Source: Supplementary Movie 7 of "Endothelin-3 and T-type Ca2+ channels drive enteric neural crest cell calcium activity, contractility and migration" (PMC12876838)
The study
The authors film embryonic mouse guts kept alive in culture and test, with drugs, which signals and ion channels affect calcium activity and migration of enteric neural crest cells, the cells that colonise the gut and form its nervous system.

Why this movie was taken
It belongs to the drug tests on chloride channels, using the blockers NFA and NPPB (50 and 100 µM in the matching figure). The guts, probably all E11.5 at the ileo-cecal junction, express the calcium reporter GCaMP6f in neural crest cells (grey, brighter when calcium rises). They are held in agarose and imaged by spinning-disk microscopy, normally at x10 and 1 frame per second. The first frame is labelled CONTROL, with a 200 µm scale bar and clock 00:00; the last reads 19:40 min:sec and shows a different view. The movie probably joins separate clips, so the clock may jump or restart; the order of the two drugs is not certain from these frames.

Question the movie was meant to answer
Do calcium signals or the appearance of the cells differ between control and chloride channel blocker conditions, and if so, how?

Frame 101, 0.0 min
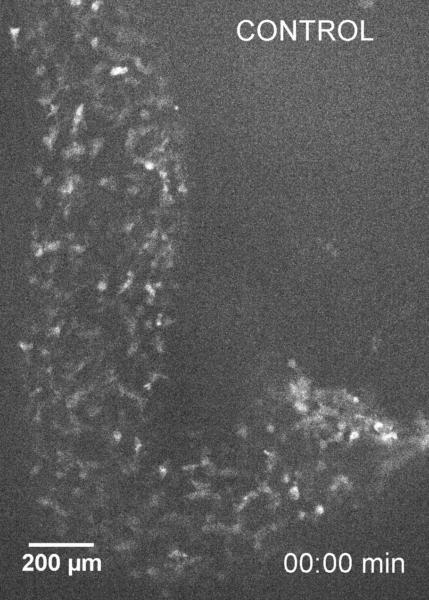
Enteric neural crest cells are spread through the wall of this embryonic gut as a loose network of small bodies and short, linked processes. They populate a long tubular segment and the bend below it, and pack more densely in a tapering region beside the bend. At E11.5 this population is still colonising the gut, and near the ileo-cecal junction it should lie close to its migration front, although I cannot assign each segment or find the front from this view. The cells migrate in contact with one another, and the study's title ties their calcium activity to endothelin-3 and T-type channels. Chloride channels could feed into this: immature neural cells often hold high internal chloride, so opening these channels lets chloride leave and depolarises the membrane, which would favour calcium entry. Chloride flow also helps set cell volume. NFA and NPPB test both possibilities, though both drugs have off-target effects.

In this control state, scattered single cells and small groups shine well above dimmer neighbours, in the tube as in the dense region. That mosaic fits unsynchronised calcium transients, but reporter level, cell overlap and focus also affect brightness, so one frame cannot show which cells are firing. The close-up shows both rounded and elongated cells, a baseline for shape.

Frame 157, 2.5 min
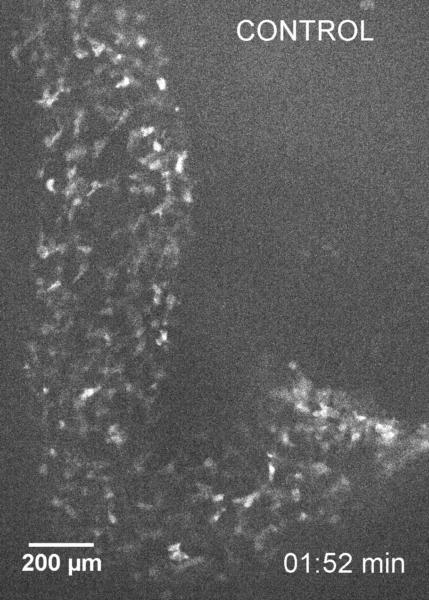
The neural crest cells are firing brief calcium transients, each largely on its own schedule. Over these 112 s of clock time, the GCaMP signal jumps to different cells, while the dim network of bodies and processes stays in place. That settles the earlier doubt: much of the brightness mosaic is activity, not just reporter level or focus. Migration cannot explain it, since these cells typically advance only tens of micrometres per hour, about a micrometre here.

Most bright cells have dimmed about 20 s later, so many transients probably last seconds. A few, such as a rounded cell along the inner flank of the tube, are bright repeatedly over the first 40 s, through either repeated firing or a sustained rise. Adjacent cells sometimes light together, including a cluster on that flank now, which could reflect local coupling or chance. No tissue-wide flash or travelling wave is evident. Active cells remain rounded or elongated, with no clear overall shape change: the baseline for the blockers.

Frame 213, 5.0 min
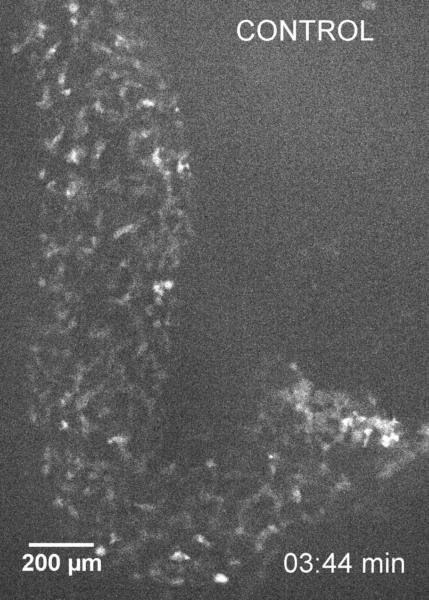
Neural crest cells keep firing on separate schedules, still in control conditions, and some now show clear recurrence. An elongated cell midway across the tube switches on at about 02:36, is still bright at 02:48, clears by 02:56 and stays dim until it fires again at 03:44 in the same place and shape. The two onsets are about 68 s apart with no firing between them, and the first transient lasts about 16 s. That separation points to repeated transients with calcium cleared in between, probably by pumps and exchangers, rather than one sustained rise.

Activity also shifts within the dense region: cells at its end nearest the tube are bright at 03:06 and 03:26, whereas cells toward the opposite end dominate at 03:44. A small group on the tube's inner flank stays bright or re-fires from 02:48 onward. Local contacts or shared signals could favour such groups, but crowding could too, and no travelling wave is resolved.

Firing persists without obvious rundown or a lasting shape change, giving a usable baseline for chloride channel block.

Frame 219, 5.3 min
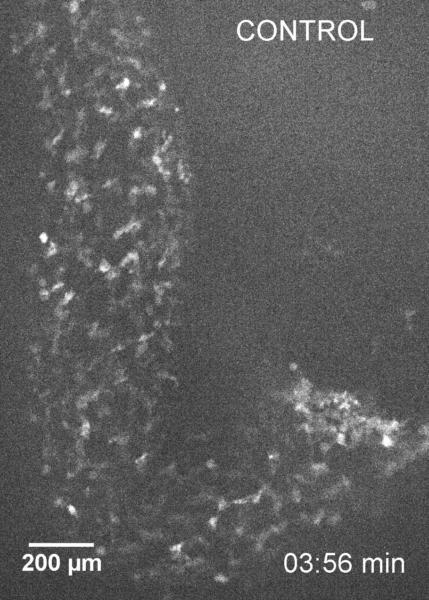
Neural crest cells switch calcium on within a few seconds, then often hold it high for about 10 s or longer before clearing it. At the tube's outer margin, a rounded cell is dim at 03:50, rising at 03:52 and very bright by 03:54. Such a fast onset fits channel opening or release from stores, but the signal alone cannot separate them. The recurring elongated cell stays bright throughout these 12 s, while a small group on the inner flank fades by the end, so durations vary between cells.

Firing also clusters locally. Across mid-tube, one cell brightens around 03:52 and an elongated neighbour follows by 03:56, while a short chain of linked cells in the bend lights by 03:50 and stays bright. Contact-dependent spread is plausible, but independent firing among crowded cells could look similar, and no front sweeps the tissue. Cell outlines hold steady, so the control baseline now includes onset and duration as well as recurrence.

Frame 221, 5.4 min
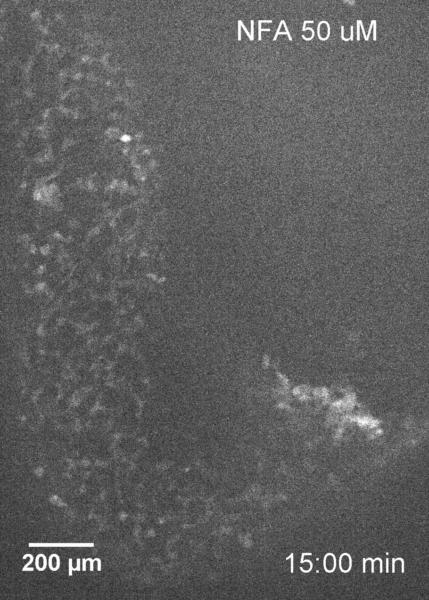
Far fewer neural crest cells are at high calcium in this first view under 50 µM niflumic acid (NFA). The clock jumps from 03:58 to 15:00, so the transition, and how long the drug has acted, are unseen. In the tube and bend, the many bright cells of control give way to a dim network with one strongly bright cell near the inner flank and a few moderate ones. The dense region keeps substantial signal, though crowded, overlapping cells could sustain that at rest.

If chloride normally leaves these cells, blocking calcium-activated chloride channels, NFA's usual target, would remove a depolarising drive and could reduce calcium entry. NFA's off-target effects, bleaching or a focus change could also contribute, and a single frame cannot give a firing rate.

The cells persist as a network without obvious widespread loss. The whole tissue has shifted by tens of micrometres, and the dense region looks narrower; drift, focus or gut contraction could explain this better than cell migration.

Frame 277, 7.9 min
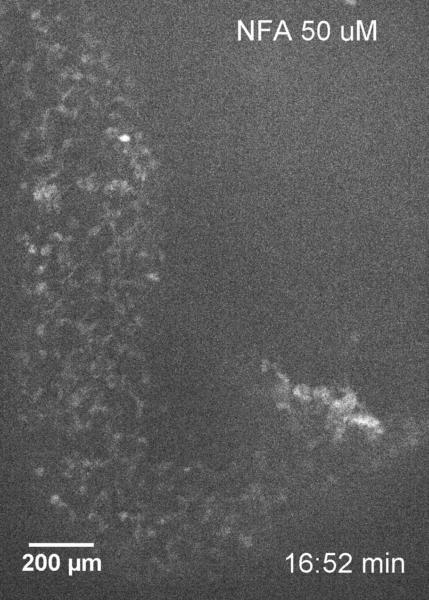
Neural crest cells have almost stopped firing under 50 µM NFA, though a few still do. Outside the dense region, calcium peaks are about 17 times rarer over these 112 s than over an equal control stretch at the same 2 s sampling. The exceptions are small and brief: a cell in the cluster near the tube's outer side fires strongly around 15:04, and two cells close together at the outer margin fire about 40 s apart, at 16:04 and 16:44. Bleaching or a focus change could dim the tissue but would not readily erase this turnover while the network stays visible. The loss fits removal of a depolarising chloride exit that helps open calcium channels, though NFA's off-target effects remain possible.

The brightest inner-flank cell never dims, so it is not evidence of surviving transients; it may be calcium-overloaded, dying or non-responsive. The dense region is nearly steady apart from a short flash at 16:42, supporting my earlier suggestion that crowding sustains its signal.

Most cells keep their outlines. Farther along that flank, an elongated cell or touching pair becomes more compact, either by retracting a process or because one partner dims. General swelling or rounding is not evident.

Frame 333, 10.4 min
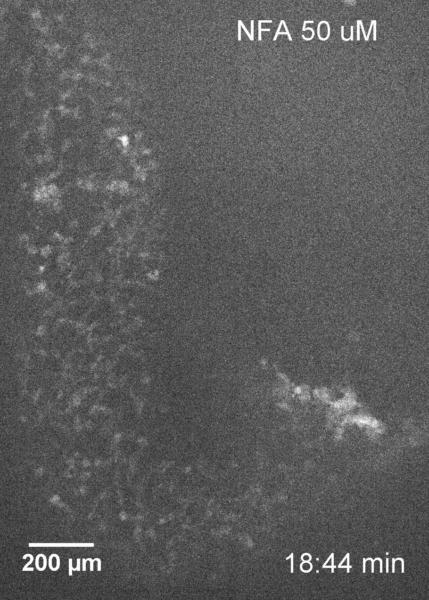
Neural crest cells remain largely silent under 50 µM NFA, but several can still fire. In the cluster near the tube's outer side, one cell lights at about 17:00 and fades over roughly 20 s; a cell beside it then fires at 17:28-17:36. Farther along the tube two cells light in close succession, the first at 17:36-17:42 and its neighbour at about 17:40. GCaMP can therefore still report rises, and these cells can still raise and clear calcium within seconds. That argues against bleaching or general cell death as the main cause of the silence, and fits reduced triggering, perhaps from lost chloride-driven depolarisation, though direct NFA effects on calcium entry remain possible. The close succession of neighbours hints at local coupling, but so few events could also coincide by chance.

The persistently bright inner-flank cell changes outline gradually from about 18:00, from elongated across the tube to roughly triangular, as bright signal extends along the tube and keeps strengthening to 18:44. It may be contracting or remodelling under sustained calcium, or calcium may be rising slowly in a touching neighbour. Elsewhere the network and dense region hold their shape, so widespread swelling or rounding still is not evident.

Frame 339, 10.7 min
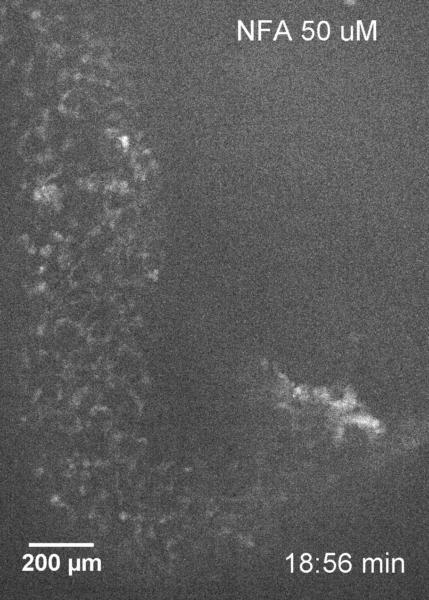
Neural crest cells stay quiet over these 12 s under NFA: no cell shows a clear calcium transient. In an equally short control stretch, a cell went from dim to very bright within about 4 s and several neighbours changed too, so the contrast holds even at this fine sampling. Beside the persistently bright inner-flank cell, the extension along the tube keeps brightening slightly, so that change is a slow, sustained rise rather than a momentary flash. A rise lasting tens of seconds without recovery suggests that calcium is not being cleared there, as in a stressed or dying cell, although one such site cannot show that NFA caused it.

The rest of the network does not visibly change. Its dim bodies and processes still form curved chains around rounded, cell-free gaps, and the bend and dense region hold their signal. Crest cells migrate far too slowly to rearrange this in seconds, and neither NFA-induced swelling nor retraction is evident on this scale. The gaps are probably part of the normal mesh, easier to see now that few cells flash over it.

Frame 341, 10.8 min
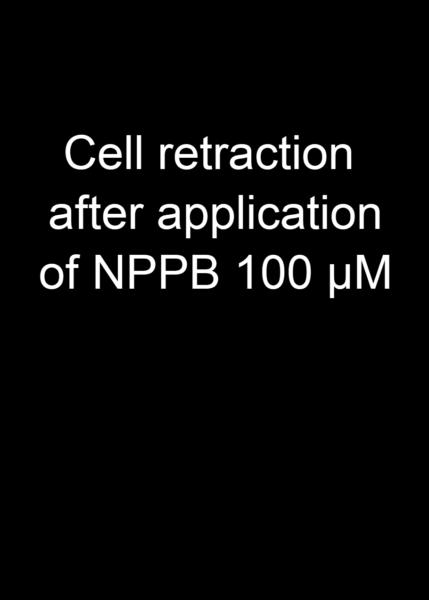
Neural crest cells end the NFA recording still quiet: between 18:56 and 18:58 no cell shows a clear transient, the inner-flank cell stays bright and compact, and the dim chains around cell-free gaps persist. Two seconds add little, but they bring no recovery and no widespread retraction under 50 µM NFA.

The movie now turns to 100 µM NPPB, and its title card says the cells retract. That is the authors' description; no NPPB-treated cells have appeared yet. Retraction would mean cells pulling in processes and losing contacts, which could hinder their contact-dependent migration. Other work limits that expectation: NPPB did not slow crest cell migration through cultured E11.5 mouse gut over 48 h (PMC4370736). Simple shrinkage is not the obvious prediction, because chloride exit normally helps cells lose volume, so blocking it should tend to oppose shrinkage. Actomyosin contraction, weakened adhesion or toxicity are alternatives; in other cells NPPB can also uncouple mitochondria. A GCaMP rise before retraction would favour calcium-driven contraction, whereas retraction without one would weaken that idea.

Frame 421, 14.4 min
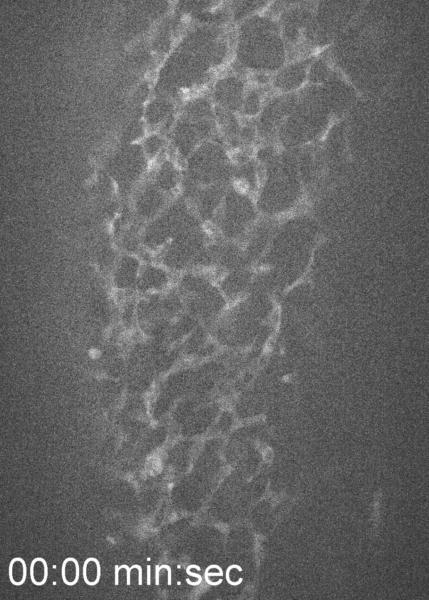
Neural crest cells in this new stretch of gut form a connected mesh: elongated cells and their processes join into chains around rounded, cell-free gaps. Enteric crest cells are known to migrate in such chains, using one another as substrate, so this contact network is what NPPB-induced retraction would break up. The clock restarts at 00:00, so this is probably the state before or just at 100 µM NPPB, though the frame does not show when the drug arrived. No retraction can be claimed yet.

Most cells carry low, similar GCaMP signal, with a few brighter, rounded bodies at junctions in the mesh and a few isolated spots at its margins. One frame cannot tell whether these are firing. Similar gaps here, if this is indeed before the drug acts, support my view that those under NFA need not be swelling or rounding. Slender bridges and marginal processes are the places to watch for thinning, breakage or widening gaps.

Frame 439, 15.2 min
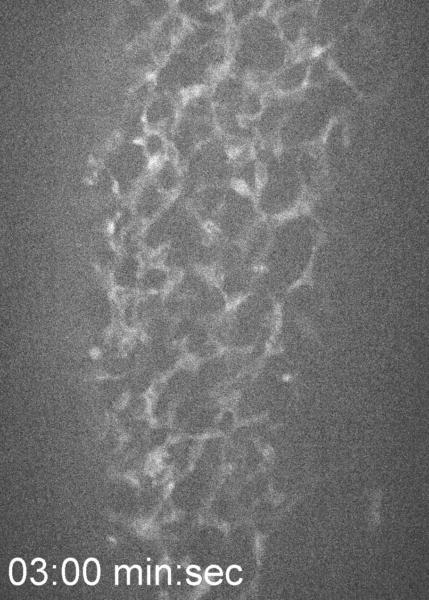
A group of neighbouring crest cells fires together in this clip, the first clear local burst of the movie. At 00:50 several linked cells around a large gap at one end of the field become intensely bright in the same sample, having been dim 10 s earlier. By 01:00 nearly all have cleared, while one elongated cell with a tapering process stays bright to 01:10 and is near baseline by 01:20. The burst spreads or starts within one 10 s sample, too fast to show which cell led, and it does not travel into the rest of the mesh. A shared local trigger is likely; in E11.5-E14.5 gut, purinergic receptors have been linked to such calcium transients (PMC11363105), so released ATP is a candidate, with direct coupling another. Outside the burst most cells are quiet. With 10 s sampling brief transients can be missed, and this is another gut, so the quiet cannot yet be credited to NPPB.

At 02:30 the background rises by about 5-8% across the whole image and the mesh softens. That probably marks disturbance or addition of the drug, which would make the first 2.5 min a pre-drug stretch, though the movie does not label it. A rounded body looks teardrop-shaped by 03:00, but clear retraction has not begun and no general calcium rise is visible.

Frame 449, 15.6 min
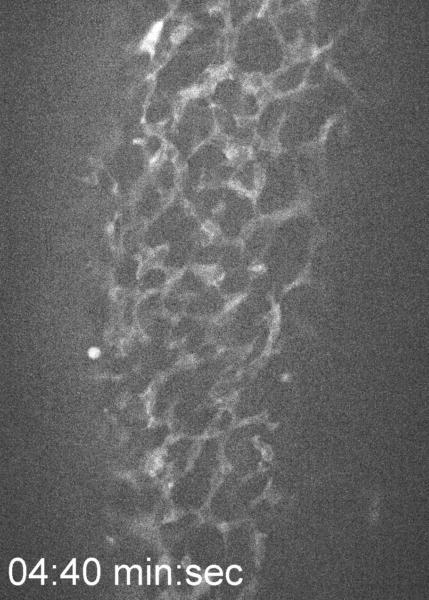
Neural crest cells fire only sparsely in this stretch, and one at a time rather than as a group. A short, slender cell or process in the mesh lights only at 04:20 and is dim by 04:30; at 04:40 an elongated cell at the tube's margin becomes intensely bright without visibly recruiting its neighbours. Calcium entry or release therefore remains possible in this gut after the probable drug addition, although transients shorter than the 10 s sampling can be missed.

An isolated round body at the same margin behaves differently: its GCaMP signal climbs steadily from 03:00 and stays high. It keeps climbing after the mesh has come back into focus, so focus alone does not explain it. Such a sustained rise suggests failing calcium clearance, perhaps in a stressed or dying cell.

The mesh stays connected and looks crisper, which supports a focus shift behind the earlier softening. The teardrop-shaped body narrows into one arm of a V with its neighbour, and several strands look thinner around clear gaps. This could be early retraction, but sharper focus could produce the same look, and no definite breakage or general calcium rise accompanies it.

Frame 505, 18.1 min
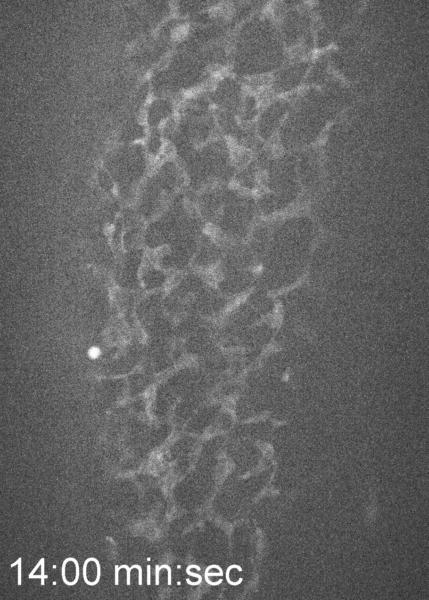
Neural crest cells fire in local bursts as well as singly, well into the NPPB clip. At 04:50 one cell in the mesh and part of a neighbour light; at 05:00 a large patch of linked cells around them is intensely bright; at 05:10 only the starter remains, fading by about 05:50. Calcium thus spreads from, or follows, one early cell within about 10 s, stops locally and clears quickly in its neighbours. Single cells then fire at 07:20, 09:30 and 12:10. Around the large gap at the field's end, linked cells that fired together at 00:50 do so again at 11:50; the cell slowest to clear then now lights at 12:00. Such recurrence suggests a locally coupled group, perhaps through released ATP, though contact-borne signals are possible. Other control guts in this study also show neighbours firing together, so the bursts need not be caused by NPPB.

A diagonal process linking a chain to a compact cell body fades between 06:10 and 09:20, and an elongated cell on one flank becomes shorter. This patchy change fits early retraction, but the whole mesh loses about a fifth of its contrast by 14:00, which can hide thin processes, and ordinary migration also remodels contacts over minutes. Most chains and gaps keep their positions.

The isolated round body stays uniformly bright and fixed, so it is probably dying or debris.

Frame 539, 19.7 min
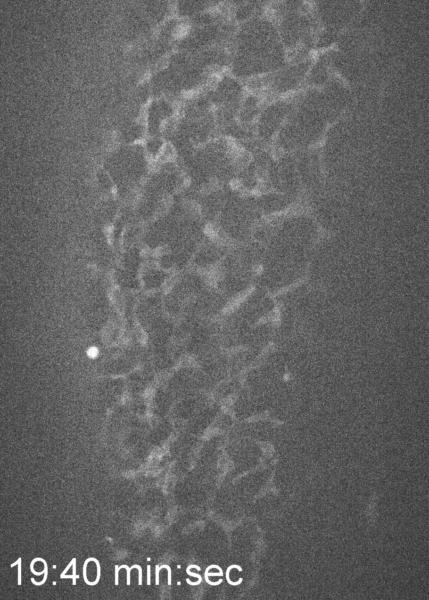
Neural crest cells are quiet for most of this stretch, with two weak and isolated events and no burst. A curved cell on the flank near the isolated round body lights along its shaft and hooked end at 15:50 and is back to baseline by 16:10, without visibly recruiting neighbours. Slender cells or processes at the margin brighten slightly at 17:30 for a single sample. Calcium machinery is therefore not abolished, but firing is weaker and rarer than in the first 12 min, which could reflect a slow drug effect or an ageing preparation.

The 15:50 transient lights up a curved process that is barely visible just beforehand. A process can thus be present yet too dim to see, and my earlier reading of faded links as early retraction is less secure. Afterward the hook is again hard to trace, while the shaft keeps about its earlier shape, so no calcium-triggered contraction is evident.

Slender links near the cell cluster below it fade by 19:40, some gaps merge and a few processes look shorter. Mesh contrast has fallen by about a quarter since 03:20, and once that dimming is allowed for, the total length of the strands is almost unchanged: some strands are lost and others appear or shift. Retraction is at most patchy and modest here, hard to separate from normal remodelling, and no general calcium surge accompanies it.

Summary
Enteric neural crest cells form a contact network through the embryonic gut wall, and GCaMP shows when their calcium rises. In control (clock 00:00-03:58), many cells fired mostly unsynchronised transients, typically about 14 s long; one rose within about 4 s, and one fired twice about 68 s apart. No tissue-wide wave was seen. Under 50 µM NFA (15:00-18:58), peaks were roughly 17-20 times rarer, although several cells still fired (for example at 15:04, 16:44, 17:30 and 17:38) and the dim network persisted. In the NPPB clip (restarted clock, 00:00-19:40), cells in another view formed chains around cell-free gaps. They fired singly (04:20, 04:40, 07:20, 09:30, 12:10, 15:50) and in local bursts of linked neighbours (00:50, 05:00, 11:50-12:00). Some links faded from about 06:10, but most of the mesh held. Chloride exit may depolarise these cells and help open calcium channels, with NFA removing that trigger. This is inference: the movie shows neither chloride nor voltage.

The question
The movie answers partly. Calcium signalling clearly differs between control and NFA in the same gut: bright cells keep changing through 03:56, whereas the 18:56 frame belongs to a nearly static stretch. For NPPB it does not answer: the clip has no labelled control, shows a different view at 10 s sampling, and cells keep firing, including large local bursts. A background step with softened focus at 02:30 may mark drug addition. Only after 12:10 does firing become weak and rare. Appearance is less clear. NFA causes no evident general retraction. The NPPB title card says the cells retract; comparing 03:20 with 19:40 shows patchy loss of links and some shorter cells, but the mesh dims by about a quarter, and strand length is almost unchanged once that is allowed for. Other work found no effect of NPPB on crest cell migration in cultured E11.5 gut (PMC4370736). Neither clip proves chloride-channel specificity.

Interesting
1. In the NPPB clip, linked neighbours fire together: one cell lights at 04:50, a patch around it at 05:00, and only the starter remains at 05:10; a group lit at 00:50 fires again at 11:50-12:00. Local spread by released ATP is a candidate, since purinergic receptors are implicated in early transients (PMC11363105) and this study's Supplementary Movie 8 shows added ATP lighting the network. Moderately sure of coupling, low confidence in the route. Test: block P2 receptors or gap junctions while imaging at 1 s.

2. Several cells still fire under NFA and return to baseline within seconds (17:00, 17:30, 17:38). NFA may reduce triggering rather than disable calcium entry or clearance. Moderately sure. Test: apply endothelin-3 or high potassium during block, then wash out, while recording voltage.

3. An isolated round body at the gut margin brightens steadily from 03:00 in the NPPB clip and stays bright to 19:40, unlike transient-firing cells. It may be a dying cell that cannot clear calcium; the rise continues after focus recovers. Low to moderate confidence, from one body. Test: add death and mitochondrial-potential dyes, compare vehicle controls, and count such bodies across doses.

